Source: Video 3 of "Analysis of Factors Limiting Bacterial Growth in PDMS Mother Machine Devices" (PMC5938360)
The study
The authors grow E. coli in mother machine chips, where cells sit in narrow dead-end channels moulded in the elastomer PDMS and open at one end to a main channel with flowing medium. They vary channel width and length and compare growth and cell size with liquid culture.

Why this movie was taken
It belongs to the channel-width series (0.6 to 1.2 µm wide, 1.15 µm high) and shows one channel labelled 0.7 × 20 µm². Cells are strain AJ5 (BW25113 background, leuB replaced by tagRFP-T and a kanamycin cassette), loaded from an overnight stationary culture and given fresh M9 medium with glucose and casamino acids at 28°C. Red is cytoplasmic tagRFP-T fluorescence, marking the cells; grey appears to be the phase contrast image of the channel. Single panel; the flared right end appears to be the opening, though it is not labelled. The printed clock runs from 0 to 366 min; the frame interval is not stated. Scale bar 2 µm.

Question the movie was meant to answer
How do E. coli cells behave over several hours in a channel of this width?

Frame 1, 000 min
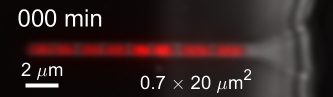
This is a single file of E. coli in a dead-end PDMS channel about as wide as a cell. Glucose and amino acids must diffuse in from the main channel, past cells near the mouth, to reach those at the closed end. The 1.15 µm height probably leaves some space above or below each rod. In such devices, rods elongate by inserting new wall along their sides and divide at mid-cell, and their growth pushes the file outward until the outermost cells are washed away. The experiment asks whether cells grow and keep their size when the walls are this close, where friction, squeezing or restricted nutrient supply could hold them back.

At time zero the cells, loaded from stationary culture, are short: about eight tagRFP-T segments, each roughly 1.2 to 1.9 µm long, fill some 13 µm from the closed end and leave the mouth empty. The segments fall into close pairs, which are probably recent sisters or cells nearly through division; the gaps inside the two innermost pairs are the shallowest, so those halves may still be joined. One middle pair is brighter in both halves, as expected if sisters inherited the same stock of tagRFP-T. One frame cannot show whether growth has resumed; lengthening, dilution of the reporter and advance toward the mouth would.

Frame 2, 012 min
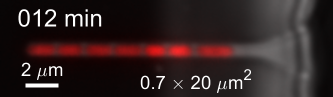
The cells have left stationary phase and are growing, even those at the closed end. The inner four cells now occupy about 6.8 µm instead of 6.1, and their elongation has pushed the bright pair outward by roughly 1 µm. Part of this gain is wider gaps between sisters, so 12% in 12 minutes is only a rough rate. The dim gaps inside the two innermost pairs have deepened most, and the one in the bright pair has cleared too. Sisters that were probably still finishing septation at time zero are therefore separating and rounding their new poles.

The outermost cell has gone, leaving seven, while its former neighbour has lengthened from about 1.9 to 2.1 µm. That departure shows the outer pair had already separated. Pushing from behind advanced the neighbour by only about 1 µm, too little to expel the last cell, so diffusion, swimming or flow at the mouth probably helped carry it off. The bright pair still stands out, so tagRFP-T dilution is not yet evident.

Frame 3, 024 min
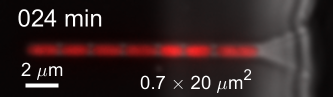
The whole file is now elongating at about the same pace, without any division: the same seven cells remain, and the row has lengthened from roughly 12.2 to 13.8 µm. The inner four, the bright pair and the outermost cell each gained about 13-16%, differences too small to resolve at this blur. If sustained, that would mean doubling in about an hour. Cells at the closed end are keeping up with those near the mouth, so glucose and amino acids are probably not yet limiting there, and wall friction is not visibly holding them back.

Because each cell adds its own growth to the push from behind, displacement builds along the row: the fourth cell's outer end advanced about 0.9 µm and the outermost tip about 1.5 µm, reaching the flare. The bright sisters remain brighter than their neighbours, probably because new tagRFP-T synthesis partly offsets dilution, and because similar growth dilutes all cells alike.

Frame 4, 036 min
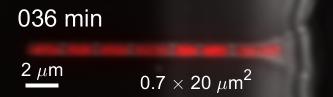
The file keeps elongating: all seven cells remain, and the row has grown by about 11%, from roughly 13.8 to 15.2 µm. The inner four gained a similar fraction together, so cells at the closed end still show no clear growth penalty from nutrient supply or wall friction. Among them the fourth cell is pulling ahead, gaining about 18% while the inner three gained about 10%. Their summed growth has pushed the outermost cell's tip about 1.5 µm farther into the flare.

That outermost cell, now about 2.8 µm long, has a dim band near its middle. This is probably the start of septation, in which the FtsZ-guided machinery builds new wall inward and narrows the cytoplasm, though the two halves are still joined by signal and division is not established.

Every cell has dimmed by some 7-14%, so photobleaching or a focus change probably contributes. The fourth cell, the fastest grower of the inner four, dimmed the most of those four, as expected if its growth dilutes tagRFP-T faster than synthesis replaces it.

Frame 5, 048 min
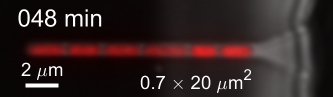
The outermost cell, the one with the dim band, has left the channel between these frames, leaving six. Growth behind it carried the bright pair's outer end about 1.3 µm toward the mouth. A similar push would have put nearly the whole departing cell inside the flare, where the walls no longer hold it in line, and flow probably swept it away. Whether its halves separated first is not visible, so the suspected septation stays unresolved.

The remaining six still grow at the earlier pace: together they span about 13.3 µm instead of 12.0, and the inner four lengthened by about 12%. Losing the outer cell therefore did not change growth deeper in the file. The fourth cell is now the longest, about 2.6 µm and nearly double its starting length, whereas the inner three have gained some 50-60%. It shows only a faint dip at its middle, no clear constriction; cells are probably still enlarging from their short stationary-phase size before dividing. The inner three and one bright sister have not dimmed further, so part of the last dimming was probably imaging, but the fast-growing fourth cell has stayed dim, which fits dilution of its tagRFP-T.

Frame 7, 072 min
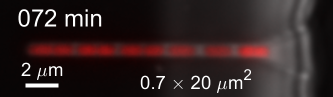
The cells have now moved from elongating to dividing. The fourth cell narrowed at its middle when about 2.9 µm long, and by 72 min a clear gap separates two nearly equal daughters of about 1.5 and 1.6 µm. This is the first division captured from start to finish. Loss of tagRFP-T signal between them fits a closed septum, with the sisters rounding their new poles and then moving apart. The inner three cells now show mid-cell dim bands, so they are probably constricting too, though their halves remain joined by signal. Their similar timing may reflect their shared exit from stationary phase.

Confinement is not visibly blocking division: these three cells lengthened by about 20% in 24 minutes, slightly slower than before but within measurement error.

The outer bright sister was lost in the first half of this interval, probably once growth had pushed it into the flare. Its sibling, now about 1.8 µm long, has taken its place at the mouth.

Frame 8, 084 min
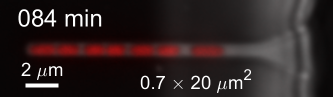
The three innermost cells are completing division almost together. Their mid-cell dim bands have deepened into distinct gaps in tagRFP-T signal, giving six daughters of roughly 1.0 to 1.5 µm, as expected when septa close and new poles round off. This supports the earlier reading that all three were constricting, and their near-synchrony fits a shared exit from stationary phase. The six now span about 9.0 µm, up from 8.1, so growth continues at the closed end, although widening gaps account for part of the gain.

Two cells have left the mouth, probably the last bright sister and the outer daughter of the fourth cell. By order and dimness, the remaining outermost cell is probably the inner daughter, now about 1.9 µm long and set apart from the row. Growth alone would have left its sister inside the straight channel, so pushing cannot fully explain the loss. Fluid motion or squeezing by the walls may have helped. Swimming is less likely: in square microtunnels, E. coli swimming speed extrapolates to zero at a width of about 0.8 µm (PMC7214458), although this channel's extra height leaves more room than that.

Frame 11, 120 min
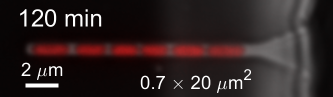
The daughters from the synchronous divisions are now in their next elongation phase. The same six cells remain, with no new division, and their file has lengthened from about 9.0 to 12.6 µm. Wider gaps make up little of that, since the summed cell length rises about 40% in 36 minutes, corresponding to doubling in roughly 70 minutes, close to the earlier pace. The clean tagRFP-T gaps support completed septation. Five of the six gained similar fractions, so nutrient limitation still isn't apparent at the closed end; the outermost of the six gained more, some 65-70%, and is now the dimmest, as expected if faster growth dilutes its tagRFP-T more. Cells now span about 1.5 to 2.2 µm, shorter than the 2.9 µm at which the fourth cell divided.

The lone outer cell drifted about 1.8 µm by 96 min, widening its gap to the row, and was gone by 108 min. Its neighbour never touched it, so direct pushing did not expel it; fluid motion or squeezing by the walls may have. The innermost cell has also moved about 0.3 µm off the closed end, suggesting that cells can slide despite the narrow walls.

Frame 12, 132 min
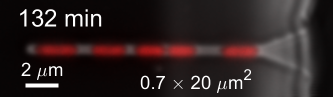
The cells are still elongating, but they now spread apart instead of moving as a packed file, so sliding adds to growth in carrying them outward. The inner four gained about 8-9% in summed length in 12 minutes, a little below the earlier pace, with no new division. The innermost cell, now about 2.3 µm long, gained about 10%, so nutrient shortage at the closed end still isn't evident. The fourth cell, nearer the mouth, barely lengthened at all.

The outermost cell has left, leaving five. Its probable sister, now about 2.0 µm long, moved its inner pole some 3 µm toward the mouth, opening a gap of about 1.8 µm behind it. The fourth cell's outer end advanced about 1.6 µm, yet growth of the inner four supplies only about 0.6 µm; widening gaps supply most of the rest. Fluid motion or squeezing by the walls could carry these cells, though the frames cannot distinguish these. Identity rests on single-file order and brightness, since the departed cell was the dimmer one.

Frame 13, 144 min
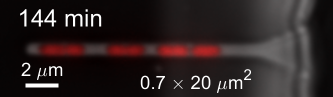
The innermost cell is probably beginning its next division: at about 2.6 µm long, it shows a dim band slightly outward of its middle, at a length where earlier cells were splitting. Its neighbour has a fainter band at about 2.2 µm, too weak to call. Both cells still have tagRFP-T signal linking their halves, so no division is established.

The inner four lengthened by roughly 8% in total. The two innermost gained about 11% each, so the closed end still shows no growth penalty. The fourth cell has again hardly lengthened, staying near 1.6 µm since 120 min, and its tagRFP-T has brightened slightly, as expected if synthesis continues without growth to dilute it. It lies nearer the nutrient supply than the others, so shortage is an unlikely cause; some tilting within the channel height could also hide growth.

The fifth cell has left, leaving four. The fourth cell's outer pole only now reaches about where the fifth's inner pole had been, so contact probably did not expel it. The fourth cell's outer end advanced about 1.5 µm, more than half of it through sliding and widening gaps. The third and fourth cells, sisters by their order in the file, stayed close together while moving outward.

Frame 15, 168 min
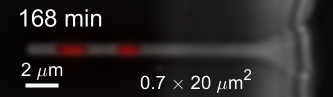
The innermost cell has divided, and the file has then largely emptied, leaving only two cells. By 156 min a distinct tagRFP-T gap separated daughters of about 1.6 and 1.2 µm, an unequal split that follows the off-centre band seen at 144 min. The survivors, about 1.7 and 1.2 µm, are most likely these daughters, because they keep the same size ratio, brightness and single-file order. Their growth over these 12 minutes, at most about 10%, is within the error of measuring cells that have just separated.

The other three cells, including the second, whose mid-cell band had deepened, all left between 156 and 168 min. The outer daughter moved some 2.9 µm outward, opening a gap of nearly 2 µm behind it, and even its sister slid about 0.9 µm farther from the closed end. Growth cannot supply such displacement. The whole file shifting in one interval, as several cells leave together, fits a brief disturbance of flow or pressure, though none is visible. Retention, rather than growth, now appears to limit this population.

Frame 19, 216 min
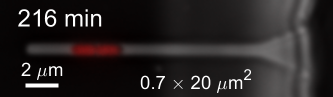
The innermost survivor has completed most of a cell cycle and is now dividing, while its probable sister has left, so a single lineage remains. It grew from about 1.7 to 2.8 µm in 48 minutes, doubling in roughly 65-70 minutes as earlier cells did. Only at 216 min does a clear dim band appear, splitting it into nearly equal halves of about 1.4 µm. This is probably septation under way, since much tagRFP-T signal still bridges the band. The length lies within the range of earlier divisions, so near-isolation has not visibly altered growth or division size.

The sister elongated from about 1.2 to 1.8 µm while moving outward by roughly 0.9, 1.5 and 2.2 µm per 12 minutes, and was gone by 216 min. Contact could not have pushed it across the widening gap. Consistently outward, increasing steps suggest biased transport rather than diffusion; a freely diffusing rod would probably wander several µm both ways in 12 minutes, so the walls must grip these cells. The survivor's inner pole stayed about 1.9 µm from the closed end until 192 min, edged out by 204 min, then slid 0.6 µm in the interval when its sister left, to 2.7 µm, so one disturbance may have moved both.

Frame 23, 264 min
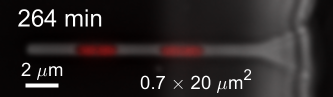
The last lineage has divided and kept growing. By 228 min a clear tagRFP-T gap separates two daughters of about 1.6 µm, confirming that the narrow band at 216 min was septation. By 264 min the inner daughter reached about 2.3 µm and the outer about 2.5 µm, around the earlier doubling time of roughly 70 minutes, so an almost empty channel does not slow growth visibly. The inner daughter has a mid-cell dim band about as deep as the one seen at 216 min, so it is probably starting to constrict.

The sisters differ in growth and in movement. The outer one lengthened by about 50% against 40%, and its tagRFP-T dimmed more, as faster dilution predicts. It also jumped about 1.9 µm outward between 228 and 240 min, then advanced about 0.6 and 0.7 µm per 12 minutes, without its sister touching it. The inner daughter's inner pole stayed about 3.1 µm from the closed end, so its loss, which I had raised as possible, has not happened. This contrast argues against uniform outward transport; the inner cell may be held by wall contact, while fluid motion nearer the mouth could move its sister.

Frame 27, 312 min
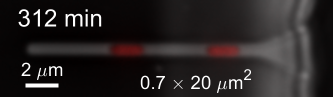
The two cells present now are a new generation, not the pair seen at 264 min. By 276 min the outer sister had left and the inner one, now about 2.6 µm long, had a clear mid-cell dim band, so the constriction suspected at 264 min had advanced. By 288 min it had split into two daughters of about 1.4 µm, set 1.9 µm apart. Each has since reached about 1.8 µm, at least as fast as the earlier doubling time of 70 minutes, so growth and division size again look unchanged.

The mother slid about 2 µm outward between 264 and 276 min, after staying still for 36 minutes, in the same interval in which its sister left. Any hold by the walls is therefore intermittent, and as at 204-216 min the loss of one cell coincides with a slide of the other, across several µm of empty channel. A shared pulse of fluid could move both. The contrast between sisters has nevertheless returned: since 288 min the inner daughter's inner pole has stayed about 5 µm from the closed end, while the outer daughter moved out by about 0.9, then 1.5 µm, untouched by its sister. The outer daughter will probably be lost next.

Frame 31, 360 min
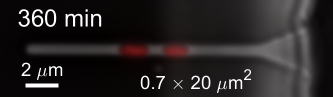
The surviving lineage has gone through another round of growth and division. The outer daughter was gone by 324 min, as predicted; its untouched sister lay about 4 µm behind at 312 min, so pushing did not expel it. In the same interval the sister slid about 0.6 µm outward, once more moving when the other cell left.

The inner daughter grew from about 2.1 to 2.4 µm by 336 min, when a dim band appeared. By 348 min, at about 2.8 µm, the band had deepened, and by 360 min clear separation of the tagRFP-T signal shows two cells of about 1.6 and 1.35 µm, so septation was probably slightly off-centre. Length rose about 50% between 312 and 348 min, doubling in about 60 minutes, so rate and division size still show no decline.

From 324 min the inner pole stayed put while growth and division carried the other end toward the mouth. The new sisters are already about 1 µm apart, mainly because the outer one moved, repeating the earlier contrast.

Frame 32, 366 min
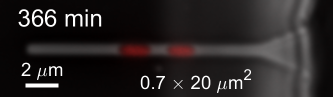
The two newborn sisters are both elongating again and still drifting apart, with no new division. Each gained about 0.1 µm in 6 minutes, to roughly 1.7 and 1.45 µm. That is barely above blur, but it fits the roughly hour-long doubling of earlier generations.

The inner sister's inner pole stayed about 5.7 µm from the closed end, so its growth appeared only at its outer side. The outer sister moved its inner pole about 0.25 µm toward the mouth, widening the gap to about 1.2 µm. With no contact, pushing cannot explain this.

Over six hours, then, these cells resumed growth from stationary phase and divided repeatedly, at about 2.4 to 3.3 µm, without a lasting slowdown from the narrow walls or nutrient supply. Growth alone would have kept the channel packed, but cells slid out faster than division replaced them, leaving two descendants of the original eight or so. Their long rests between outward slides suggest they are gripped by the walls rather than freely floating. The movie does not show what moves them.

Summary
*E. coli* cells in a dead-end channel take up nutrients diffusing from the main channel, elongate and divide, and growth pushes the file outward. The eight or so short stationary-phase cells were already growing by 12 min, with cells at the closed end keeping pace. They enlarged before dividing: the fourth cell, the fastest grower of the inner four, split by 72 min at about 3 µm, and the inner three followed nearly together by 84 min. Cells mostly doubled in about 60-75 minutes, with some variation between neighbours. The lineage that lasted divided every 60-72 minutes, close to the 72-minute doubling the authors' supplement reports for liquid culture.

Early on, packed cells advanced mainly by shared growth. From about 84 min, cells also left without being pushed by neighbours, and by 132 min the file was spreading apart. Three left between 156 and 168 min, leaving two, probably daughters of the innermost cell. From then on, one lineage persisted. It divided by 228, 288 and 360 min, and its outer daughter was lost after each of the first two. Two sisters remained at 366 min.

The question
In this channel the cells grow and divide for six hours without lasting slowing, but they are poorly retained. Growth shows between 0 and 48 min and again from 84 to 120 min; division shows at 72-84, 156, 228, 288 and 360 min, at about 2.4 to 3.3 µm. The spreading file at 132 min and the nearly empty channel at 216 and 366 min show the losses. In the authors' companion movies of wider channels (one 0.9 µm, the other 0.8 or 0.9 µm), the file stays nearly full for the same six hours, so steady loss is not general to the setup. A looser fit alone does not explain it either, since wider channels should hold cells less tightly.

The movie answers partly. It is one channel, so small effects on growth or size would be missed, and blur prevents reliable measurement of cell width. By the scale bar the channel is about 16.5 µm long from closed end to outer mouth, against a labelled 20 µm, so absolute lengths may be up to a fifth too small; rates are unaffected. The cause of the losses is not visible.

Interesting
1. Cells rest, then slide, and always outward. From 156 min, every interval in which a cell left also saw the innermost cell slide 0.6-2 µm, though they were usually not touching; otherwise it mostly stayed within about 0.2 µm. Pulses of fluid or pressure, or walls that squeeze a cell toward a slightly wider mouth, could do this. I am confident of the movement, not the cause. Swimming is less likely, as speed extrapolates to zero in tunnels about 0.8 µm wide (PMC7214458). Non-flagellated mutants, stopped flow, faster imaging and inert particles would separate these.

2. The inner three cells divided almost together by 84 min. Stationary-phase cells may share a delay until they reach division size. The starting cells lay in close pairs, so shared birth may also help, although the fourth cell divided before its probable sister. Three neighbours could coincide by chance. FtsZ and DNA-replication reporters across many channels, started from stationary or exponential culture, would test this.

3. Neighbours can grow at different rates, and faster growers tend to lose more tagRFP-T brightness. The fourth cell nearly doubled by 48 min and dimmed by about a quarter, while the inner three grew 50-60% and hardly dimmed; between 120 and 144 min another cell barely lengthened and brightened slightly. Dilution against steady synthesis would explain both. These are few cells, and bleaching or focus could contribute. Many lineages with illumination controls would test whether brightness reports growth.

